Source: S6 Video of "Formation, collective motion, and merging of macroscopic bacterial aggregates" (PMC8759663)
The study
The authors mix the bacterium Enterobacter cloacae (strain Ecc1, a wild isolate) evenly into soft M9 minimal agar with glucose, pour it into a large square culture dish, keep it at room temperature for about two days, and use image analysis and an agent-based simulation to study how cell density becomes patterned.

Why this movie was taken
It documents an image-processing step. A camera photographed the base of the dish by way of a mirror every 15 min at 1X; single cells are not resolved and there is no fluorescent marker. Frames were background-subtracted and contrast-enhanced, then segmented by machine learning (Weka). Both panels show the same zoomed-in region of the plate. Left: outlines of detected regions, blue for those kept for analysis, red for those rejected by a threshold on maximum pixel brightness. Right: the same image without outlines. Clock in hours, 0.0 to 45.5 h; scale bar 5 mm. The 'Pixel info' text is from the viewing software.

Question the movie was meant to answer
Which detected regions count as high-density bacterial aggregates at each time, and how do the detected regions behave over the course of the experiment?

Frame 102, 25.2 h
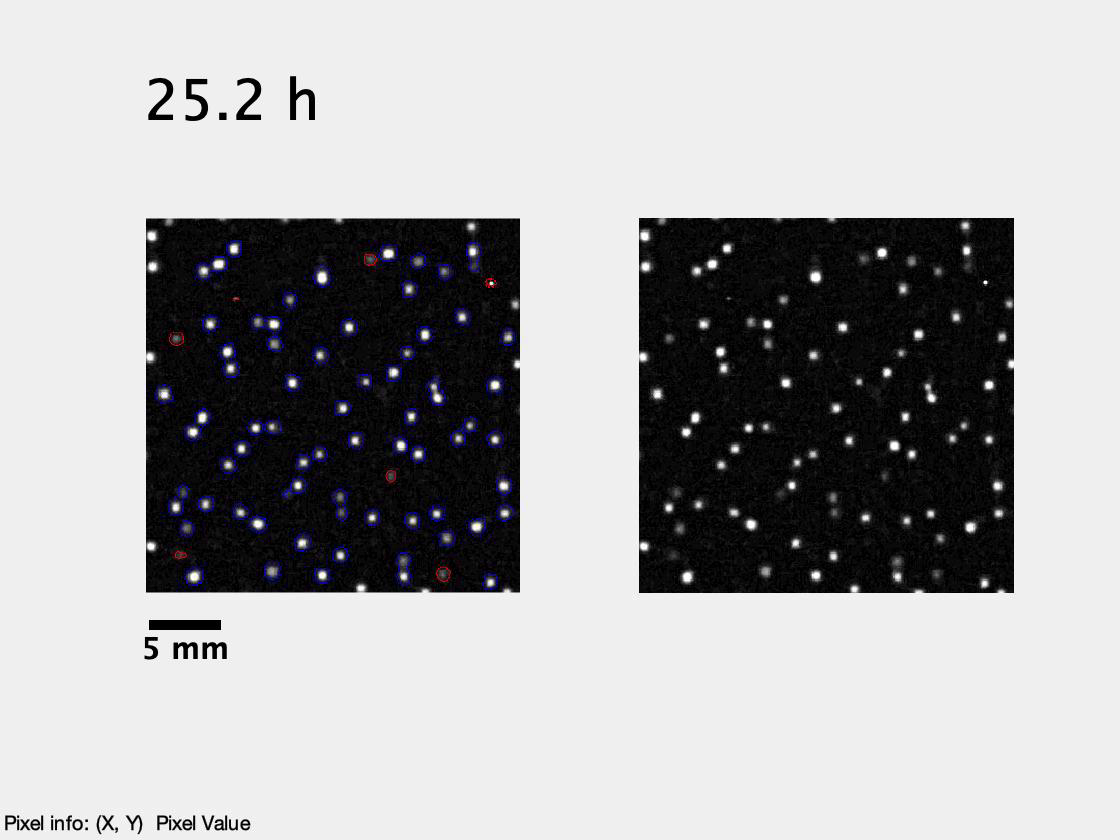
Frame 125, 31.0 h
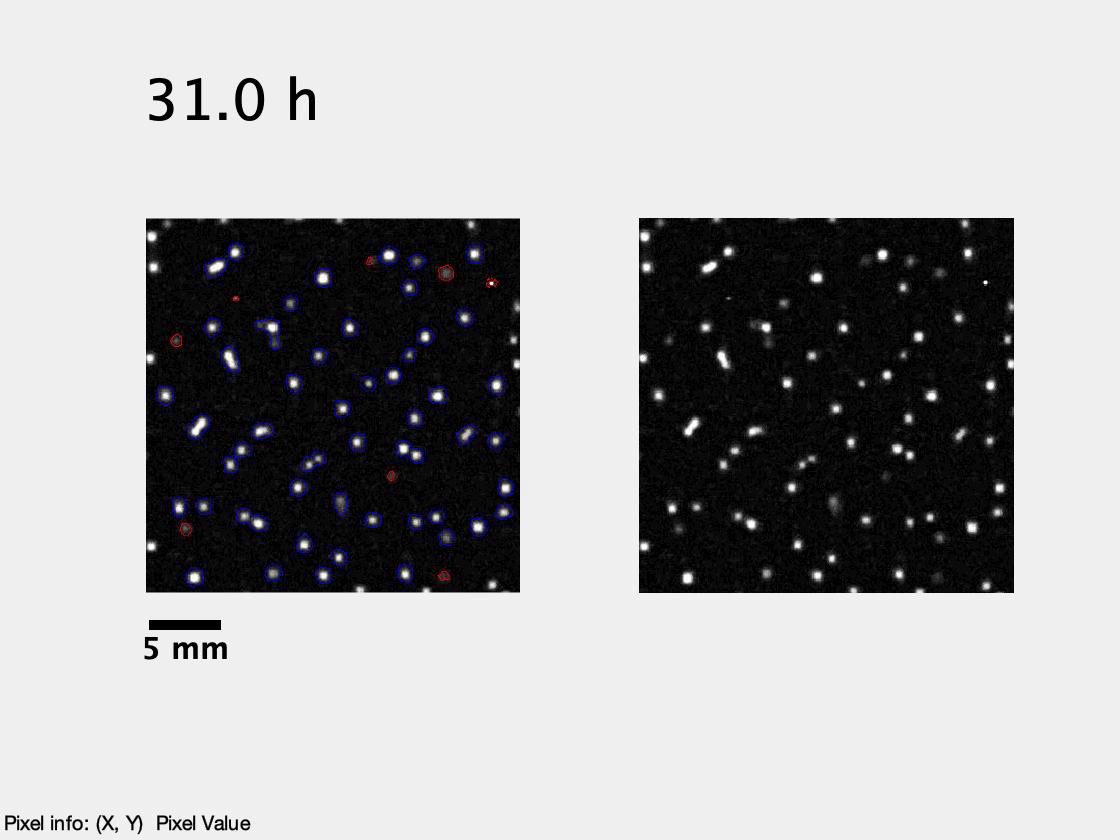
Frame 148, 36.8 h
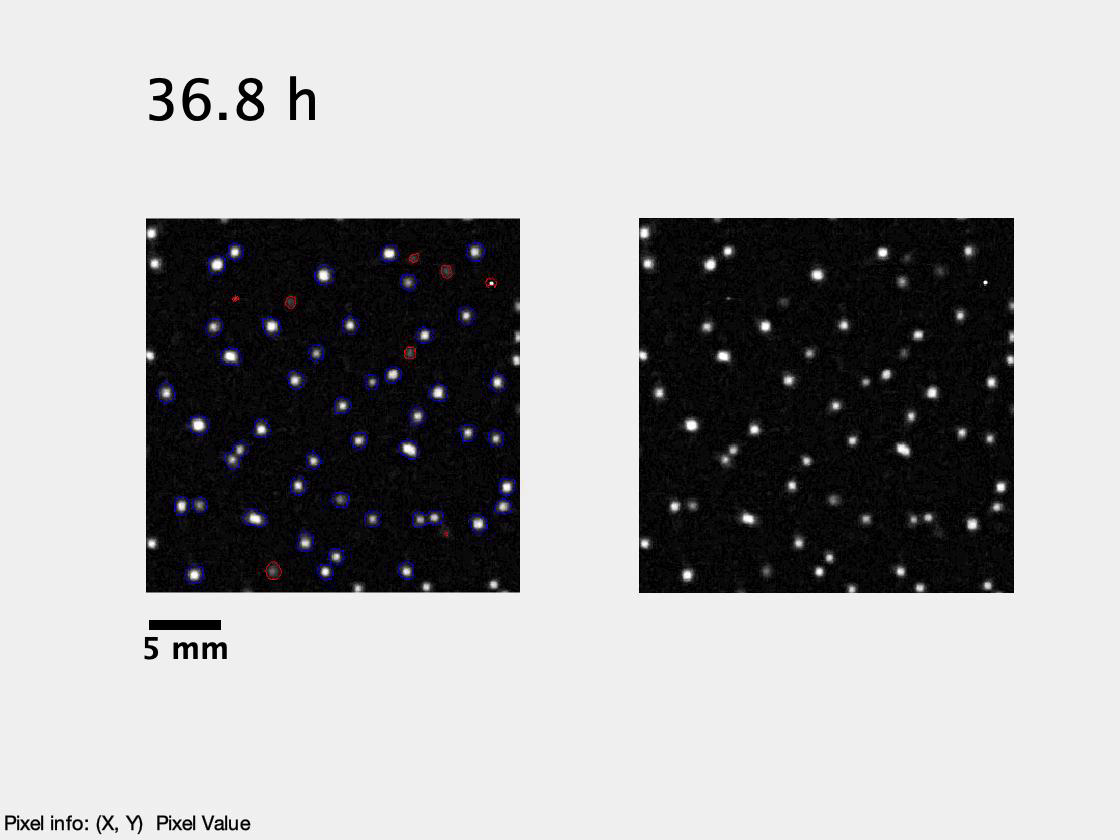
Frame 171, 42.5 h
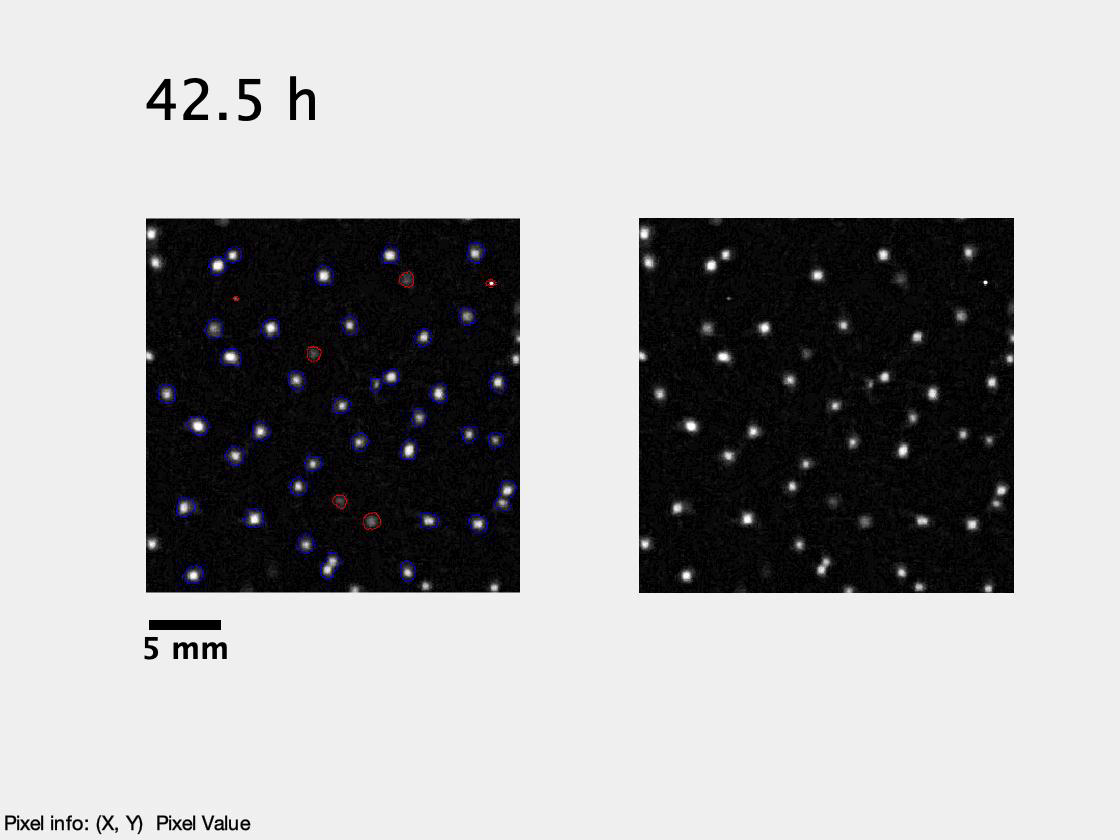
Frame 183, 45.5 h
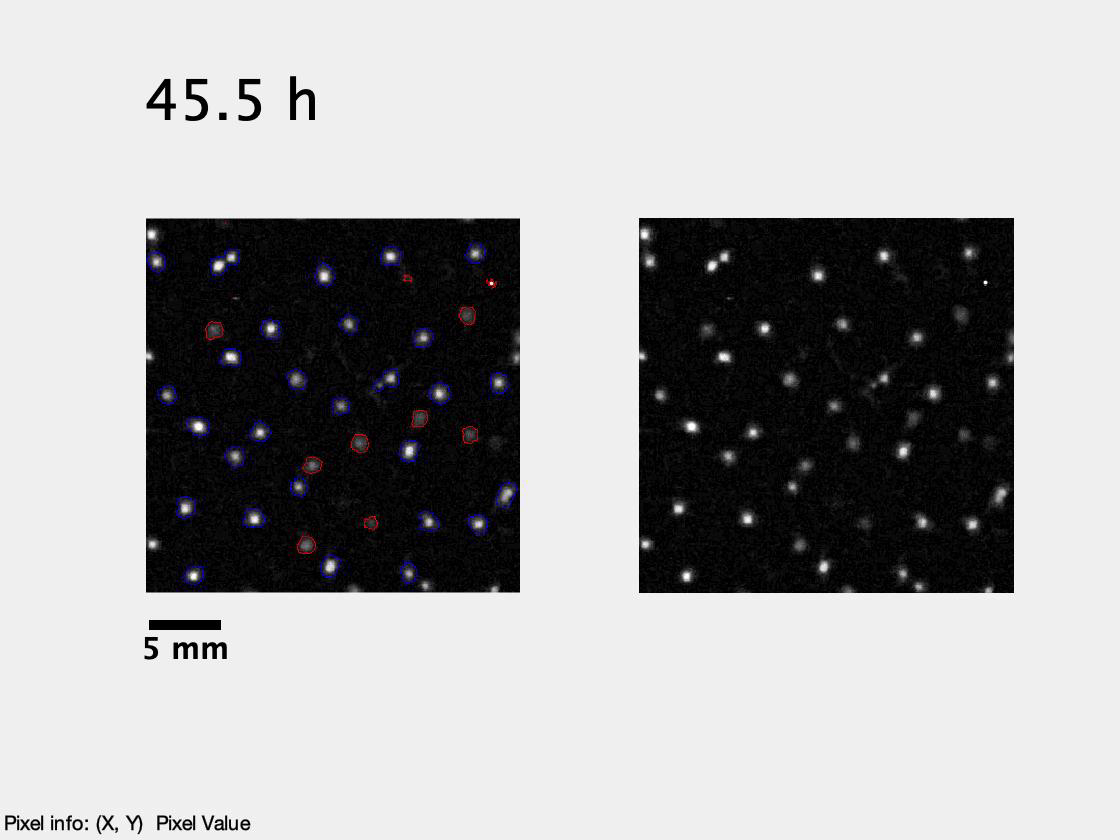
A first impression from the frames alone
Aggregates keep attracting and fusing while others a few millimetres away disperse. Seen: after about 40 h several isolated aggregates dim and broaden. Over the same hours the lower-edge pair becomes one spot, the right-edge pair becomes one elongated body and the upper-left pair keeps narrowing. Inference: a field-wide shutdown of sensing, secretion or motility should stop approach as well as retention. Their coexistence suggests that dispersal depends on the mass of each aggregate or on local chemistry, with a rising minimum size for stability. Simple failure of chemotaxis is then less likely.

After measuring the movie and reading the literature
Bacterial clumps still merge while smaller neighbours dissolve
In one dish of bacteria gathered into millimetre-scale clumps, close neighbours keep pulling together for hours while fainter clumps a few millimetres away spread out and fade, shortly before a clearing wave crosses that part of the plate and removes merged clumps as well.

What is missing comes first. S6 and its wide-field companion S1 are the same plate, so the full observation has no independent repeat. Nothing measures chemistry or swimming during these hours, and model variants were not run.

Seen in S6: between 40.2 and 45.5 h, 3 of 3 named pairs move closer, for example the right-edge pair from 1.19 to 0.60 mm. Fixed synthetic pairs with widening halos do not imitate this. Over the same hours 13 of 34 isolated aggregates lose over half their height: 10 of 10 faint ones, 3 of 24 brighter ones. Thirteen of 34 also widen, against at most 4 in each earlier window. Only the moderately faint class (n=6) widens while nearly keeping its fitted mass; the faintest lose most of it and the brightest lose some without widening. Cells swimming out is therefore an inference for six aggregates, not a general finding.

Seen in S1: a clear zone opens in the upper right near 40-41 h and spreads; 3,244 of 3,977 aggregates lose half their height by 51 h. It crosses the S6 field mainly after S6 ends. Brighter aggregates outlast their neighbours in 109 of 109 patches. The three named pairs also broaden and fade later (3 of 3 by eye). That S6's scattered fading is this front's early edge is plausible, but position within S6 does not predict fading significantly.

The first reader's interpretation is partly supported. Fate follows both brightness and place. But a rising minimum size is not needed: aggregates lose roughly equal absolute height whatever their brightness (slopes 1.01-1.03 before 40 h, 1.15 after), which alone removes faint ones first; a changing background could even mimic it. Nor is failing chemotaxis made unlikely. A simultaneous shutdown is excluded on this plate, while a gradual or spreading one is not. Closing just before dispersal gives mixed evidence: pairs 0.9-1.4 mm apart slow, then recover; wider ones do not slow. Late closing speeds resemble earlier ones at equal distance, from few pairs.

The paper already describes merging, shows one merger complete at 45.5 h (S9 Fig), says aggregates dissolve after 36 h, models a minimal area and simulates a dwindling aggregate joining its neighbour (Fig 7). What I did not find there is the moving clear zone and the faint-first order; several supplementary figures remain unopened. Nearest outside paper opened is PMC3789734, simulated coarsening without a dispersal front in the passages read. Replicate plates filmed past 50 h with oxygen and glucose mapped would decide.

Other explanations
1. Halo overlap with fixed centres: rejected by free-centre fits and the synthetic control; 3%.
2. Ordinary coarsening or steady equal loss, no late change: fits the earlier windows, and pair speeds at matched distance are similar early and late (1.0-1.4 mm: 0.051, 0.056, 0.079 mm/h; late n=5 windows from 3 pairs; 0.6-1.0 mm late n=1). Does not explain widening rising to 13 of 34 or the whole-plate clearing. Contributor 70%; whole explanation 10%.
3. Field-wide fall in sensing, secretion or motility: a simultaneous one is excluded by the moving front in S1, but a gradual or spreading one is not, since large close pairs could still attract while faint aggregates fail. So the first reader's argument against chemotactic failure is not supported; 35% as local mechanism.
4. A rising minimum size: compatible, but equal absolute loss does as well; 25%.
5. Rising background removed by background subtraction, taking an equal amount from every spot: would give dim-first loss and is not excluded for that part, 20%. It does not predict widening or closing pairs.
6. Pairing protects: aggregates with a neighbour within 1.3 mm last 0.55 +/- 0.12 h longer (n=110), but those at 1.3-1.6 mm do not (0.04 h, n=452). May be merged mass or mixed tracks; 20%.
7. Focus: the clean dust speck keeps its width; vertical movement in the 2 mm agar cannot be seen; 5%.

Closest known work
Nearest: PMC8759663 (source, opened): same plate, merging to 45.5 h, dissolution after 36 h, minimal-area model. Left as new: only the timing and order of dissolution (a moving clear zone, faint first) and its overlap with fusion. PMC3789734 (passages opened): simulated E. coli spots coarsen to one cluster; no dispersal front in those passages. PMC6448878 (passages opened): E. cloacae complex swarm bands at 2-5 mm/h that do not break into spots; it cites Adler for glucose or oxygen gradients; a lead for the cause only. PMC9626439 and PMC12541401: search openings only, not opened. Six keyword searches gave nothing closer; weak evidence of absence.

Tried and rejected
Halo overlap and stage drift as causes of closing. Late pairs as unusually fast. Coexistence as proof against failing chemotaxis. Mass threshold as required: weakened by the near-unit slopes (S1 one hour before local half-loss, median slope 1.04, above 1 in 67 of 109 patches). Closing shutting off before dispersal: only one distance bin slows, and it recovers. Pairing effect in S6 (+0.145) shrinks to half an hour and one distance bin in S1. Front speed 6.7 mm/h (iqr 4.4-10) comes from a coarse, noisy map: order of magnitude only. Limits: height stands in for mass, display is stretched and clipped, S1 pixels are 0.32 mm.

